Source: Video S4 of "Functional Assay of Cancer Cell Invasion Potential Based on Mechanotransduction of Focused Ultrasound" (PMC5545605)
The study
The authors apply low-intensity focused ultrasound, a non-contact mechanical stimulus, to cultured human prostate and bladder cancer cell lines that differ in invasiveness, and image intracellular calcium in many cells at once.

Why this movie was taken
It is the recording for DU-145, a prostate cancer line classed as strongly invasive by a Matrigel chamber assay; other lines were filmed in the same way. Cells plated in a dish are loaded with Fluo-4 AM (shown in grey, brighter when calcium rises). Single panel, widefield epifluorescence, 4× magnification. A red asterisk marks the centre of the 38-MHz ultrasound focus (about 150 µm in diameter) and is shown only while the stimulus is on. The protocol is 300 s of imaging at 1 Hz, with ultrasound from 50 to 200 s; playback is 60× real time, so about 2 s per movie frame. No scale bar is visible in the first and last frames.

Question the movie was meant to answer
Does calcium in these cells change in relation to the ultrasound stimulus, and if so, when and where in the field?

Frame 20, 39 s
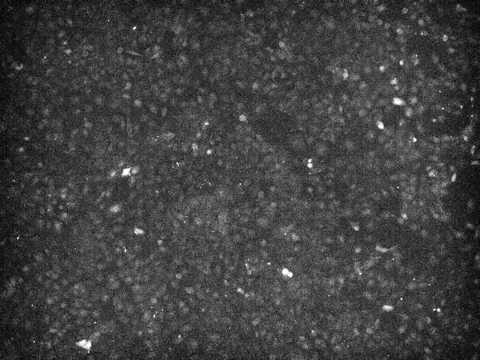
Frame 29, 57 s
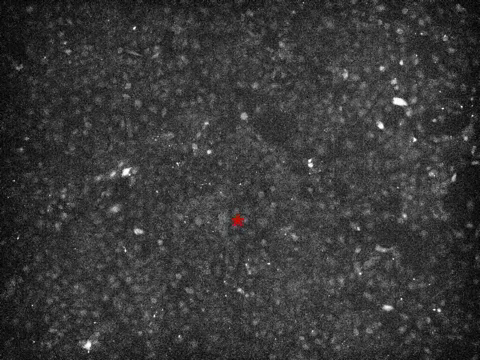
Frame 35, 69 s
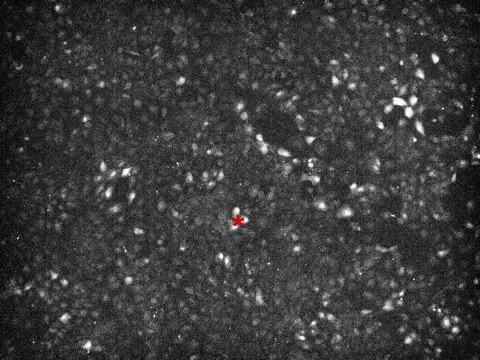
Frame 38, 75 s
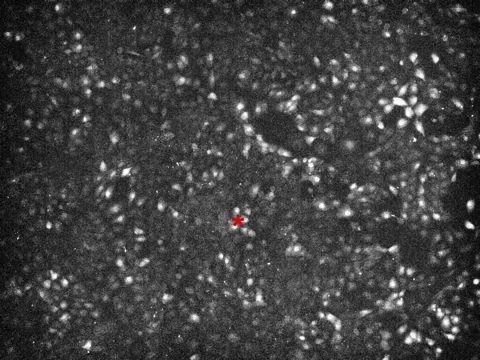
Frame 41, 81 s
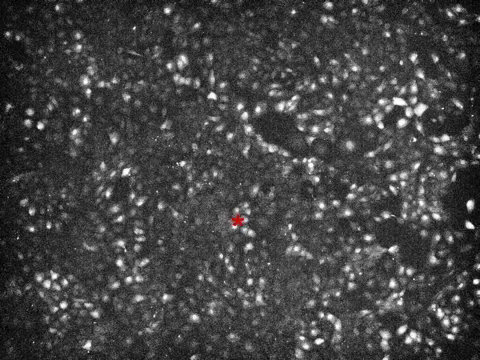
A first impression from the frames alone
Persistently bright cells may act as local hubs, with neighbours responding early, repeatedly and late. Frames: neighbours of the left-hand bright pair flicker before ultrasound and brighten by 57 s, just ahead of the general response. At 67–69 s two of the densest early groups surround this pair and the upper-right core, which became bright at about 24–45 s. Two cells beside the core oscillate, and its rosette is still bright at 231–247 s when most of the layer is quiet. Two later long-bright cells each gain an active neighbour: at the lower-right gap near 220 s and left of the central gap near 290 s. Known: leaky or damaged cells release ATP, which raises calcium in neighbours. Inference: high-calcium cells may raise local messenger and sensitise the cells around them, giving a many-centre response without a focal wave. Counterexample: the cell that brightens toward the lower right from 170 s does so while its surroundings fade. Shared local density or geometry could also explain the pattern.

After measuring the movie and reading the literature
A few over-bright cells have active neighbours
In one dish of prostate cancer cells, about three cells with lasting high calcium had adjacent cells that later lit up, pulsed or stayed lit, but most other bright cells did not, it was not found again in the movies tested, and the cause is untested.

Does a cell stuck at high calcium excite its neighbours, and do such cells seed this layer's many-centred ultrasound response? The decisive tests, a death dye, apyrase, a gap-junction blocker and single-cell ablation, cannot be run on a movie. The one replication available, the other movies, came out negative: 0 of 3 tested.

Within this dish, 1 of 8 automatically detected lasting switch-ons was followed by more neighbour activity than random positions; two sites were borderline at P=0.06-0.07. That one case is clean. Beside the central gap a cell lights 48 s after ultrasound ends; 42-52 s later 3 of 7 neighbours rise on different sides of it, against none of 300 random positions.

The upper-right core is the most visible case. It lights before ultrasound, and two touching cells rise at frame 31, about 25 s later, among the first 20 of 910 cells. Ultrasound began in between, so these may be primed ultrasound responses. The closest 5 of 5 cells are still bright at 231-247 s, then 2 of 8, then about a tenth; one pulses nine times, past ultrasound offset. Halo measured zero, and density- and gap-matched controls differ. At the lower left, adjacent cells or processes flicker in turn before ultrasound, with 3 of 5 early against 0 of 37 controls, but no late or repeated activity.

Much goes the other way. The left pair's neighbours are not early and are dimmer late than controls. One saturated cell recruits 0 of 11. Two other bright objects have no significant ring. Once the named hubs are removed, 19 static bright objects show at most a marginal timing effect (p=0.05) and no late or peak effect. One bright doublet was loose, and a crawling particle mimicked late events.

What is seen is local order and persistence at about three sites. Injury, causation and messenger are untested. Chance selection or a shared stressed patch remain possible. The wider claim, that hubs generate the ultrasound response, is not supported: early responders are spread over the field.

The source paper reports oscillations and an extracellular messenger and, in Fig. 3, plots DU-145 timing against the focus only. Damage-to-neighbour ATP signalling in epithelial cancer layers is known (PMC2857883), as is a distinct first ring in endothelium (PMC13738708 abstract). What remains new is a small, unreplicated instance.

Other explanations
Chance plus selective noticing (about 25%). For: 1 of 8 switch-ons significant, no repeat, sites chosen after looking, left pair null. Against: upper-right late signal 37.7 v null 4.2 +/- 4.4 and the central-gap sequence, 0/300.

Shared local vulnerability (about 20%): patches of stressed or heavily loaded cells that gain calcium independently. For: the right side is early overall. Against: the upper-right effect survives matching for density, gap distance and region; three central-gap neighbours follow one cell rather than rise with it. Not excluded.

Optical, debris or display artefact (about 5%). For: a crawling particle made about four late "events"; a loose doublet left at ultrasound onset. Against: zero halo at the upper right. Halo was not separately measured at the central gap, but its neighbours rise at least 20 frames after the core lights and appear as separate objects.

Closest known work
Nearest opened: PMC2857883 (passages read). Injured A549 cells release ATP, apyrase abolishes the neighbours' calcium response, and scraped PC3 layers also carry a wave. Same: signal from damaged to neighbouring epithelial cancer cells. Differs: deliberate scrape, wide wave.

PMC13738708 (opened; only the abstract was available): after single-cell laser injury in endothelium, the first ring responds distinctly, blocked by carbenoxolone, and spread beyond needs ATP. Same: special first ring. Differs: evoked injury, endothelium.

Not opened, listings only: PMC7771078 (laser-killed heart cells), PMC6409003 (oscillations after corneal wounding), PMC7325310 (ultrasound and PANX1 in invasive cells).

Left as new: only that, in one DU-145 dish, spontaneously bright cells at about three sites had active touching neighbours, one ring oscillating past ultrasound offset. The kind of event is known. The search was limited to the calls listed.

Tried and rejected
- All 24 static bright objects as hubs: earlier (p=0.003) and brighter late (p=0.001), but onset by frame 33 not raised (p=0.155), and weak or absent without the named hubs.
- Brightness alone as predictor: no clear effect for the four brightest outside the named hubs.
- Late event clustering, 20 of 33 near hubs: not used, because the hub list includes cells still bright from the response and about four events are one moving particle.
- (387,306) as a hub: early, late and more peaks and 2/10 after switch-on, P=0.07, but chosen partly because it stays bright, in a crowded area; its late value is partly circular.
- PC-3 late cluster: settling clumps. PC-3 "switch-ons" at frames 25-26 coincide with ultrasound onset.
- Left pair as a dense early centre: no timing difference, late signal lower than controls.

